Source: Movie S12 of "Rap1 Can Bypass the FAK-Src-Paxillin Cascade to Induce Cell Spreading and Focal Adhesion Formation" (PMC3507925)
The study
The authors replate human A549 carcinoma cells that stably express Epac1 onto fibronectin-coated glass, film them by live epifluorescence microscopy, and ask how the small GTPase Rap1 and the kinase Src act in cell adhesion and spreading. The compound 007 (a cAMP analogue) activates Epac1, which switches on the cells' own Rap1. PP2 inhibits Src family kinases.

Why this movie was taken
It tests adding PP2 late, to cells already plated for some time, here in the continuous presence of 100 µM 007; a companion movie does the same without 007. Cells express GFP-Lifeact, which labels F-actin (shown in grey; brightness differs between cells). Single panel, 20× objective, several cells per field, one image every 5 min. The printed clock runs from 30 to 390 min, apparently time since plating. Filming ran for about 2.5 h, then 20 µM PP2 was added (marked by a blank frame), then about 3 h more. Scale bar 10 µm according to the caption.

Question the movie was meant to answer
What do the shape and spread area of 007-treated cells do over time, before and after PP2 is added?

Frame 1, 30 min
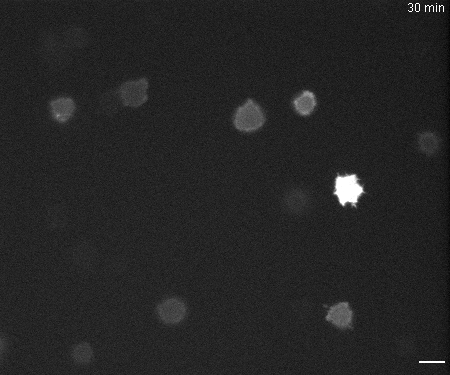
These are A549 lung carcinoma cells settling onto fibronectin, and most are still at the start of attachment. Normally, integrins bind the fibronectin, and talin and other adaptors couple them to F-actin. Actin polymerisation then pushes the membrane outward while myosin contractility pulls against the new adhesions, so spread area reflects the balance between the two. Here 007 activates Epac1, which loads Rap1 with GTP; in other cells Rap1 promotes integrin activation and lowers contractile tension. Src family kinases act at the same adhesions, phosphorylating FAK, paxillin and p130Cas to drive Rac signalling and adhesion turnover. Adding PP2 late asks whether cells that have already spread with Rap1 active still need Src activity to keep or extend their shape.

At 30 min the cells are compact and well separated. Several are nearly round with smooth edges, while others have begun to probe the substrate: one is drawn out to a blunt point, and two bear short, actin-containing spikes, probably filopodia. Lifeact marks a modest cortical rim in some cells, but no stress fibres or broad lamellipodia are resolved. The brightest cell is saturated, probably from high reporter expression, so only its outline is informative. Rap1 activity itself is not reported here.

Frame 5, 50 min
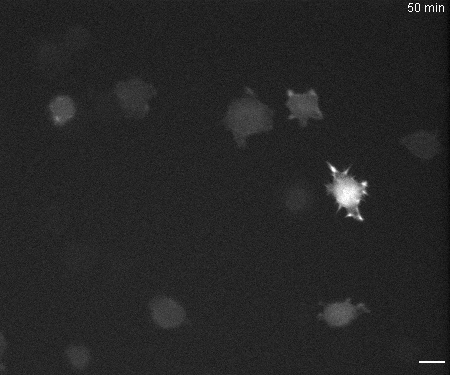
Most of the cells have moved from attachment into active spreading, pushing out several separate protrusions instead of one continuous lamella. The small cell with the cortical rim loses that rim by 40 min and becomes a star with Lifeact concentrated at its corners, so F-actin has probably shifted from the cortex to sites of polymerisation and new adhesion. The edges between the corners curve inward, suggesting that tension still pulls between anchored points. Its larger neighbour widens while actin-rich projections appear and withdraw within 5 to 10 min, so not every protrusion becomes stably anchored.

The brightest cell now shows long spikes with actin-dense tips. Its body has dimmed, probably because it is flattening and leaves less labelled material in the light path; bleaching could contribute, but the cell at far left, still compact, dims much less. That cell shows how unsynchronised spreading is. With no 007-free cells here, the pace cannot be credited to Rap1.

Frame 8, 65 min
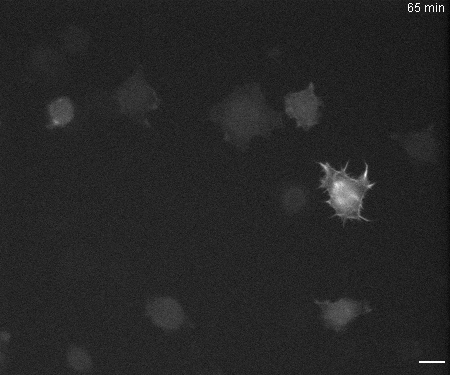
The cells that anchored early are now converting separate spikes into broader spread area. The brightest cell lays thin cytoplasm between its spikes, so its body grows outward toward their bases while many new spikes appear around the rim. Probably the spikes hold adhesions on fibronectin and Arp2/3-driven branched actin fills the gaps. Lifeact now lines the inward-curved edge between its upper spikes, consistent with actin bundles under tension between anchors. The actin-dense spots at its spike tips come and go within 5 to 10 min, but its area keeps growing.

Its larger neighbour expands fairly steadily on all sides and dims as it does so, which fits flattening. The small star, by contrast, loses its bright corners and swaps projections: one with an actin-rich tip is present at 60 min and gone by 65, when another has formed on the opposite side. It is still probing, with little net gain in area. The far-left cell stays compact, so active Epac1–Rap1 signalling, if present there, has not been sufficient for prompt spreading.

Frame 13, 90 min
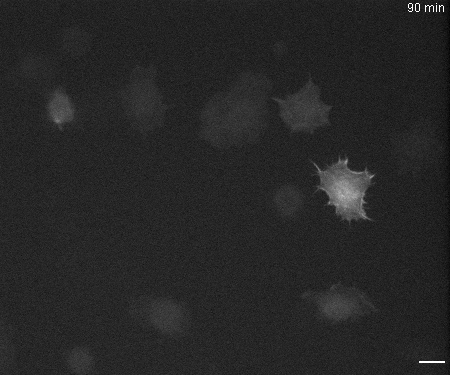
Spreading is now diverging into two forms, probably because cells balance edge-wide actin polymerisation against tension between anchors differently. The large neighbour of the star replaces its pointed projections with a smooth, lobed margin by about 80 min, suggesting that protrusion has become more continuous around its edge, as a branched-actin lamella would produce. It keeps dimming as it widens, consistent with further thinning.

The small star has moved from probing to net growth: its body widens and its corners persist longer, with nearly straight edges between them at 85 min. The brightest cell fills the gaps between its spikes, leaving shorter spikes joined by inward-curved, Lifeact-lined edges. These are probably contractile actin arcs, so active Rap1, if present, has not abolished tension there. The lower-right cell extends a thin, faint sheet around its thicker centre.

The far-left cell only becomes slightly elongated, keeping Lifeact at one pointed end, and the round cell beside the brightest one remains unspread.

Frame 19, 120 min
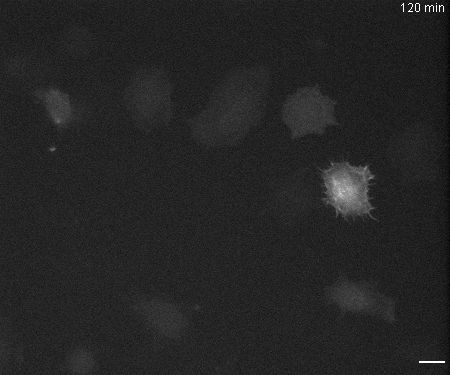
Spreading is shifting from gaining area to reshaping it, and late cells are catching up. The round cell beside the brightest one, unspread at 90 min, widens from about 100 min and dims as it does so. It stays in place as a continuous disc, with a defined margin at 110 min and a broader, paler one at 120 min, so it is flattening onto the fibronectin and not detaching. The far-left cell dims and sends a faint projection from its upper end, so its delay was not a permanent block.

The star's long points are absorbed into a broader body with short corners, as if the membrane between anchors has advanced. Its large neighbour draws out into a smooth oval, gaining length more than width. The lower-right cell extends a lobe on one side while its opposite edge withdraws, a sign of polarisation and perhaps early migration. The brightest cell gains no area: shorter spikes replace its long ones and its deepest concave edge flattens, suggesting tension is now shared among more anchors.

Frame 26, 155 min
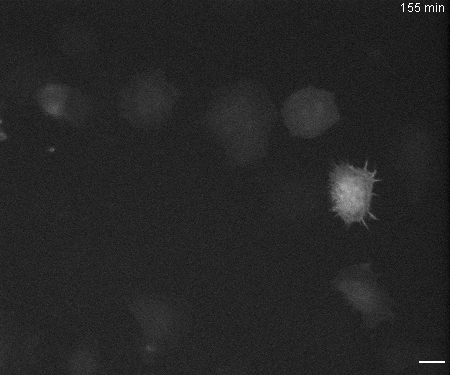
The cells that spread early are now mostly redistributing area by protruding on some edges and withdrawing others. PP2 has not yet been added, so this restlessness is part of the baseline. The star's membrane fills in between its anchors until it is a rounded polygon, though its corners hardly move outward. Its large neighbour withdraws one flank and, from about 140 min, extends a broad lobe on another, turning its long axis with almost no gain in area.

The lower-right cell loses its single dominant lobe and protrudes on a new side as well, so the polarity suggested at 120 min did not mature into sustained migration.

The brightest cell becomes narrower and longer: one side draws in with only short spikes, while long ones turn over elsewhere. The spikes may be filopodia or, where the edge retreated, retraction fibres. The far-left cell's labelled body goes on widening, still catching up. The pale, rounded sheet beside it may be its own lamella or a much dimmer cell partly underneath, since a faint round cell lay on that side earlier.

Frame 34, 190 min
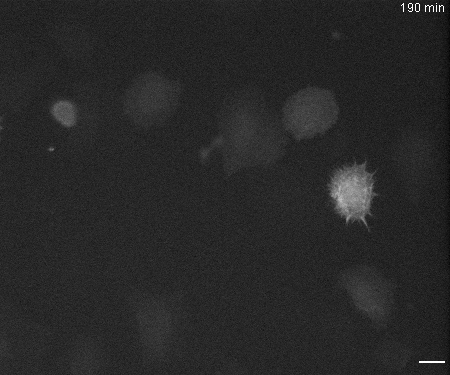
PP2 is added between 175 and 180 min, and these 007-treated cells show no general collapse. In the companion movie without 007, the same addition makes nearly every cell retract into a near-sphere by 190 min. PP2 therefore most likely acts on the machinery that keeps untreated cells spread, and Epac1-Rap1 signalling probably spares the cells here.

The star, its large neighbour, the lower-right cell and the brightest cell all stay within about a tenth of their area. The star had already rounded by 170 min and formed a small point by 175, so neither change can be credited to PP2. The lower-right cell pulls in a pointed tail after 180 min and becomes blunter. The brightest cell keeps its spikes, mostly short, and shrinks only slightly.

The far-left cell is the exception: it is still flat at 180 min but a compact, brighter oval by 185, having lost roughly a quarter of its labelled area. Its adhesions were young, or its Rap1 response weak, so contraction may have won. The pale sheet beside it does not retract with it, so it probably belongs to a dimmer neighbour. A bright-ended rod is already at the flank of the star's large neighbour at 180 min and pivots by 185. It may be a tail or a cell fragment swept in during the addition.

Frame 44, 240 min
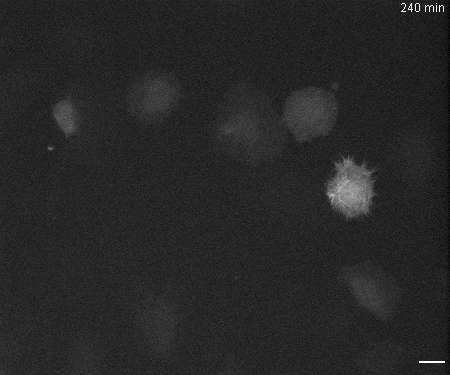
With PP2 present for about an hour, most of the spread cells keep their area while still reshaping their edges. Cells in the companion movie without 007 are still round at this time, so maintaining spread here probably bypasses the need for Src that untreated cells show. The star stays a broad disc and gains only a small corner by 240 min. Its large neighbour takes in the bright-ended rod between 200 and 205 min, leaving a Lifeact-rich spot that persists just inside that margin. Recoil of a tail or the pulling-in of an attached fragment would both look like this. The lower-right cell becomes more angular without collapsing.

The brightest cell contracts mildly: it grows rounder and brighter and is about a tenth smaller at 220 min than before PP2, and it loses its long lower spikes. It then raises new spikes on the opposite edge, where its body advances by 240 min and regains most or all of the lost area. Actin assembly and local protrusion therefore continue, perhaps supported by Rap1-dependent adhesion. The far-left cell stays compact until about 225 to 230 min, then elongates and sends out points, so its earlier contraction was not a permanent loss of adhesion or protrusive ability.

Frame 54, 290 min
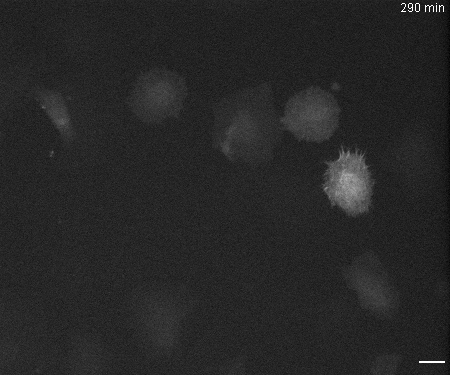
About 110 minutes into PP2, the cells still push new edges forward, so Src inhibition has neither collapsed their spread nor frozen their actin. The far-left cell recovers furthest: it stretches into a tapered band, sends a faint extension from its upper end and dims, consistent with renewed flattening. Its earlier contraction was therefore reversible with PP2 still present.

The star's large neighbour extends a point from its flank by 265 min. The Lifeact-rich spot left where the rod was taken in lies at the base of this point, and by 270 min a streak runs from it to the new margin. Thin cytoplasm then spreads beside the streak by 280. Probably actin bundles anchor there while branched actin fills the adjoining gap, much as in early spreading.

The brightest cell gathers its upper spikes around one prominent projection at 250 min, then spreads its body into the base and carries a row of spikes by 275, ending about a tenth larger than at 240 min. Its opposite edge draws in only slightly, suggesting weak polarisation rather than established migration. The star exchanges its lower corner for one facing its neighbour, with little change in area.

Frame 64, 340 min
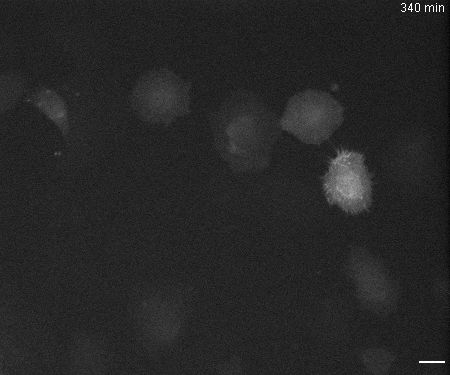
More than two hours into PP2, the main cells hold their spread area while still rearranging their edges, so persistent 007 treatment coincides with a stable but dynamic spread state. The large neighbour of the star withdraws its pointed upper corner by about 325 min and becomes a smoother oval. Its Lifeact-rich streak is by then a curved band bordering the thicker centre, with thin cytoplasm beyond it, probably an actin arc between lamella and cell body. The star keeps its corner facing that neighbour and broadens slightly on the opposite side.

The brightest cell gathers its upper spikes into a longer projection by 300 to 305 min, loses it, and forms another by 330. Each lasts minutes, yet the body only fills their bases, so filopodial turnover continues without sustained migration. Small Lifeact-rich spots near that edge may be actin foci at adhesions. The far-left cell becomes a crescent with a narrow tail, suggesting uneven adhesion and tension rather than further clear spreading. A very faint, flat cell beside it, at the edge of the field, begins to condense into a brighter patch from about 335 min, so not every cell is stable.

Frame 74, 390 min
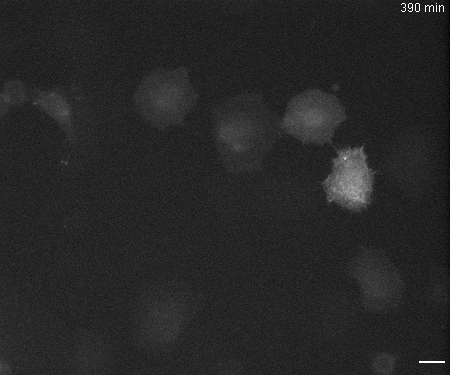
The main spread cells hold their area to the end, about 210 minutes after PP2, while actin keeps remodelling their margins. Most cells in the companion movie without 007 are still round at this time, so active Epac1-Rap1 signalling is the likely reason Src activity is not needed to stay spread here.

The brightest cell draws its upper spikes into a sharp corner by 365 min, then broadens that edge again by 390. A Lifeact-rich streak below it strengthens at 375 to 380 min and shrinks to a spot by 390, probably an actin bundle that assembles and then contracts or disassembles. A thin thread, glimpsed from 340 min and clearest from 375, spans the gap to the star, perhaps a filopodium or retraction fibre. The star gains small corners, while its large neighbour's curved band becomes less distinct.

The far-left crescent keeps its tail. The faint cell beside it is a compact disc by 350 min, and by 385 a second rounded body touches it at the edge of the field, so it may have rounded up to divide, though a second cell arriving would look the same. A faint cell at the lower edge also shrinks, ending as a small disc with a bright actin rim. Division or weakened adhesion could explain such late rounding.

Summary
A549 cells spread when integrin adhesions on fibronectin anchor F-actin, actin assembly pushes the edge out, and myosin tension pulls back. Here 007 should keep Rap1 active through Epac1, although the movie does not report Rap1 or Src activity. At 30 min most cells were compact. By 50 to 65 min several extended Lifeact-rich spikes, and cytoplasm then filled the gaps between them. By 90 min the star and its large neighbour had widened greatly, while the far-left cell lagged. From about 120 to 155 min the early spreaders mostly redistributed area, advancing some edges and withdrawing others.

PP2 arrived between 175 and 180 min. Most spread cells kept their area, though the brightest was about a tenth smaller at 220 min before it re-extended. The far-left cell contracted between 180 and 185 min and began re-extending at about 230 min. Through 290 to 390 min edges and spikes kept turning over, probably because adhesion and actin assembly persisted. Two faint cells at the field's edges rounded late.

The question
Before PP2, 007-treated cells go from compact to broadly spread, unevenly in time. Four well-labelled cells (the star, its large neighbour, the brightest and the lower-right cell) gain roughly 2.5- to 3.5-fold in area between 30 and 155 min, most of it by 90 min. After PP2 they largely keep that area for about 210 min while changing outline (155, 290 and 390 min); the star widens at most slightly, because it also brightens. The far-left cell's contraction at 185 min is the main exception.

The companion movie without 007 gives the contrast. There the cells spread less before PP2, and nearly all retract into near-spheres within about 10 to 15 min of its addition; most stay round to 390 min. So the addition works, and 007 treatment, most likely through Rap1, makes spreading resistant to it. Limits remain: each condition is one field, faint cells have edges that blur into background, neither movie measures Src or Rap1 activity, and neither has a vehicle addition.

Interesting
1. The last of the well-labelled cells to spread contracted when PP2 arrived, as cells without 007 do, then recovered with PP2 present. Young adhesions may depend more on Src, or this cell may have had a weak Epac1-Rap1 response. Low confidence: it is one cell, and the addition could have disturbed it. Test with a vehicle addition, and PP2 at several times with paxillin and Epac1 labelled.

2. The cell to the right of the far-left cell has a rounder outline at 290 min than at 155 min, and the brightest cell's spikes are mostly shorter. Src may support corners and polarity more than area; in fibroblasts it is involved in polarised elongation [PMC7912711]. Low confidence: the star does not become rounder over the same period, and in another movie a 007-treated cell given PP2 before plating spreads as a disc that still has long spikes. Test by measuring circularity and spike length against the inactive analogue PP3 and a second Src inhibitor.

3. The large neighbour formed a Lifeact-rich streak by 270 min, starting from a spot left where a rod-like extension was taken in at 205 min, and it became a curved band by about 325 min. An anchored bundle may become a contractile arc bordering the lamella. Moderate confidence in the change, low in the mechanism. Test by co-imaging myosin II, with and without blebbistatin.

